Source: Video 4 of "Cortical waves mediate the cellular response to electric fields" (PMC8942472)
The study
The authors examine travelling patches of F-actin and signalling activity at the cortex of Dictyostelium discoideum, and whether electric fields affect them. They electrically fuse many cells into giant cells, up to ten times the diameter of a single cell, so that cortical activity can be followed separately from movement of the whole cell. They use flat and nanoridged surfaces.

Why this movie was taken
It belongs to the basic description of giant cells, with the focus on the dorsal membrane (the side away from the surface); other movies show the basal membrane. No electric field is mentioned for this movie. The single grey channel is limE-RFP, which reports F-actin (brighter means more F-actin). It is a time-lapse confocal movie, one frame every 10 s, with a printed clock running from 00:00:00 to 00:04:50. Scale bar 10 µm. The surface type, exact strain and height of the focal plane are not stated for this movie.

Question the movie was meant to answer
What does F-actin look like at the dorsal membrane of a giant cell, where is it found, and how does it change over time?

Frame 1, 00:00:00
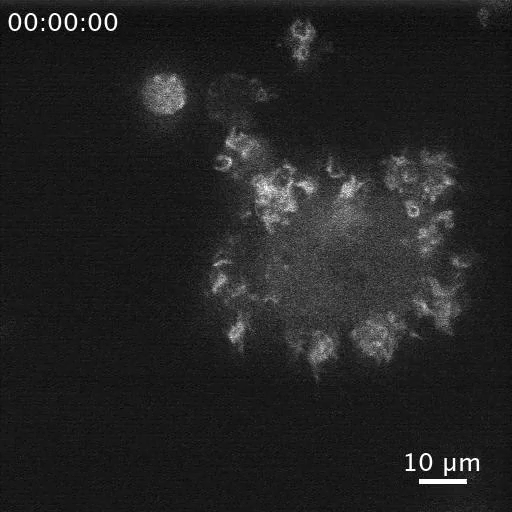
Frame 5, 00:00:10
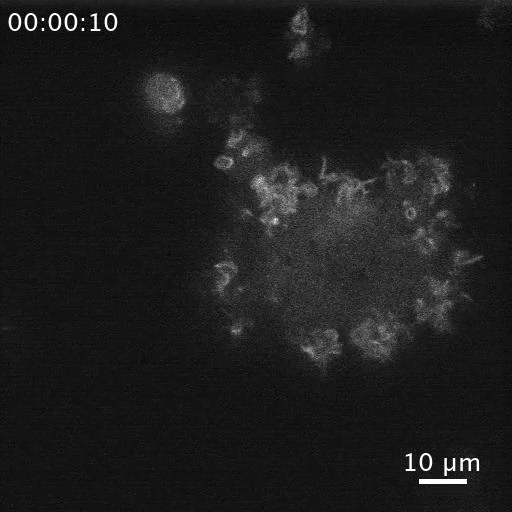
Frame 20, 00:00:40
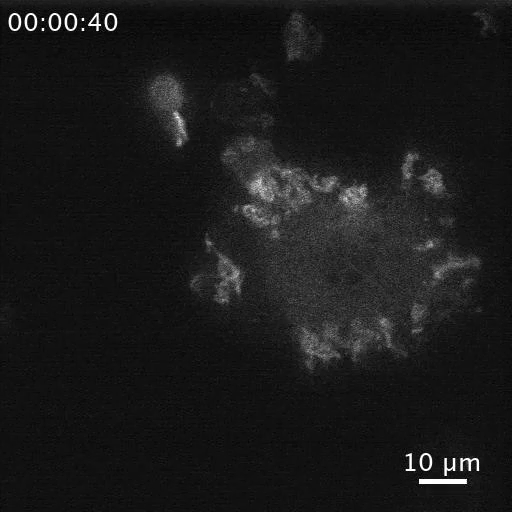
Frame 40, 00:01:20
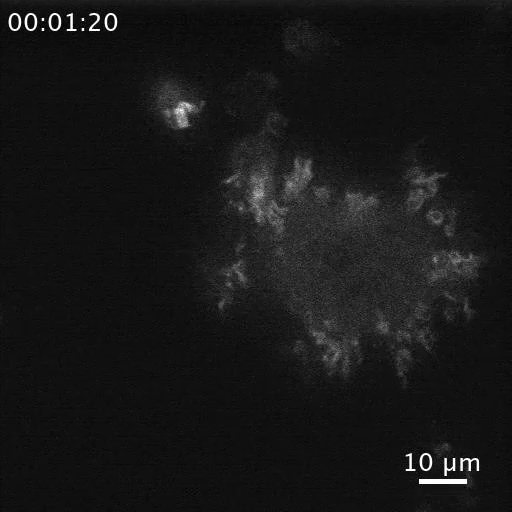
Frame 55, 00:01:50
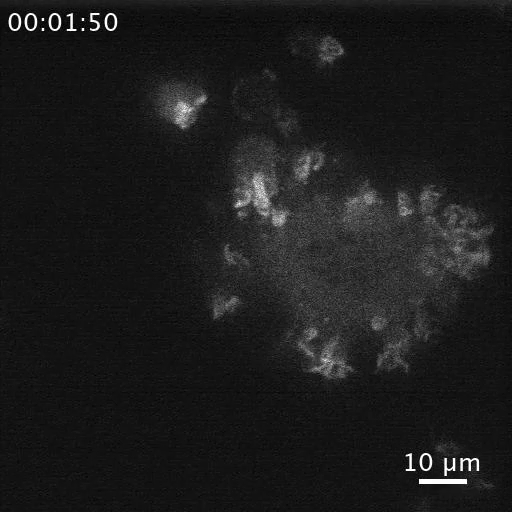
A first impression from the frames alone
Active sites stand apart from the cell body, as if rising from an unseen thin skirt. Seen: many F-actin structures lie several µm outside the edge of the diffuse cytoplasm with dark space between, notably the left sites at 00:00:40 to 00:01:10 and 00:02:40 to 00:03:20. Inference: the plane may cut a domed body plus separate ruffles or cups that rise from a thin peripheral lamella below the plane. The actin would then mark the edge of the spread basal sheet rather than the rim of the dorsal dome, which changes what 'marginal dorsal activity' means. The notes treat the structures as lying on the margin itself.

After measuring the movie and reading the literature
Actin folds stand outside the sliced cell dome
In a slice through the upper part of a giant amoeba, some bright actin folds sit a few micrometres outside the body outline seen in that slice, and in a second giant cell filmed at two heights most such folds lie over the wider lower part of the cell, many close to its edge and above actin there.

What cannot be tested comes first. Video 4 has no membrane marker and no basal partner that I could open, so nothing in it shows where a fold joins the cell. Video 12 is the same recording. The two-plane evidence is one other giant cell, Videos 10 and 11.

In Video 4 some actin folds do stand off the grey cytoplasm. Detached components appear in 21 of 30 time points at a half-level outline, with a median gap of 3.9 µm. The gaps are shallow: 0.30-0.38 of body level at the clearest left site and 0.50-0.57 at the upper left. Counts change with threshold, and one cruder outline found only four. Thin cytoplasm or blur may fill part of the gap.

The second cell shows why folds can stand off. Its body outline in the dorsal plane is inset about 3-7 µm from the basal edge. Of 76 detached components, 57 project mainly inside the basal footprint, and those listed among the 19 others sit at two small neighbouring cells. My first analysis gave 100% only because it dropped actin farther outside, and a strict footprint threshold lowers containment to 19 of 59.

Does the actin mark the basal edge, as the reader proposed? For most dorsal actin, no: within the shoulder zone 14% lies within 2 µm of the rim, where 45% of the area is, in 21 of 21 time points. For detached folds, partly yes: 98 of 112 reach within 2 µm of the rim, although only 52 of 112 do so by median position, and choosing detached folds favours the rim. Detached folds also lie over basal actin more often than depth-matched places, 61 of 87 against 30%. Interior basal waves hardly brighten the dorsal plane, so bleed is an unlikely full explanation. Order in time is not shown: strong basal actin preceded 12 of 36 onsets, and the angular correlation has no clear lead. A fold or steep wall crossing both planes would look the same.

The source paper supplies the frame: a dorsal slice 6 µm up, narrower than the base, with cup-like waves seen only in cross-section. The figures I opened do not plot folds against the basal edge. The nearest paper, PMC7614961, already says basal waves can escape up the side of single cells to form macropinosomes. What is left is a one-cell count in a giant cell, and a caution that 'dorsal margin' means the margin of one slice. Fast z-stacks with a membrane marker are needed.

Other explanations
1. Detached folds rise from basal actin at the rim (about 0.35). For: 79 of 112 lie over basal actin; depth-matched, 61 of 87 against 30% expected, and 69 of 87 have more basal signal than their null. Bleed looks small where testable: interior basal waves 1.24-1.32 above body level raise the dorsal signal by only 0.00-0.04 (7-10 time points). Against: basal bands arriving first are not shown. Of 36 onsets only 12 had strong basal actin in the preceding 60 s, 16 had it at onset, and 11 first had it at or after onset; median basal signal does climb 0.61 to 1.89 before onset, but dorsal climbs too. The angular correlation is broad, with no clear lead (r=0.265 at 0 s, null maximum 0.258). A tall fold or steep wall crossing both planes would give the same overlap. Repeated time points make 112 components about 45 tracks in one cell, and a small touching cell merges with the footprint in some frames.
2. Separate unfused cells: explain some components (19 of 76 lie outside the footprint in Video 11; upper-left ones in Video 4), not most (0.1 overall).
3. Dim cytoplasm or out-of-focus light misread as a gap (0.3 as a contributor): gap signal is 0.3-0.55 of body level; not separable without a membrane marker.
4. Drift, focus or display artefact (under 0.05): the stand-off recurs over time and in a second cell.

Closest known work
Nearest: PMC7614961 (opened, passages). 3D light-sheet of single Dictyostelium; basal waves do not produce macropinosomes 'unless they escape up the side of the cell', and cups form on any exposed part. Same: cups project from the body, and a basal-to-side route is named. Left as new: in one giant cell, counts of dorsal folds against dome outline, basal rim and basal actin.
PMC5154761 (opened, passages): most cups split from existing ones; a cluster of cups arises from a small basal F-actin structure; a ruffle touching the substrate can start a basal wave, so the link may run in either direction. Differs: no two-plane map of a giant cell.
PMC6413885 (opened, passages): giant-cell basal waves; limited-range waves give cup-like macropinosomes. No dorsal map in the passages seen.
PMC7616836 (opened, passages): stalled-wave review; passages seen do not address this.
PMC2851664 (not opened, abstract only): waves on the attached surface with phagocytic-cup-like organisation.

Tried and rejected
First Video 4 outline bridged the gaps. First Video 10/11 run used a wrong scale and included post-field frames with failed outlines. The next runs excluded actin more than 3 µm outside the footprint, which made containment near-certain; replaced by checks. My earlier statement that folds do not mark the basal rim: narrowed, since 98 of 112 detached folds reach within 2 µm of it. My earlier suggestion that optical bleed explains the basal/dorsal match: weakened by the interior test. Video 12 as a repeat: same recording. Haze as proof of a skirt in Video 4: halo could account for it. Basal actin leading dorsal: not shown.

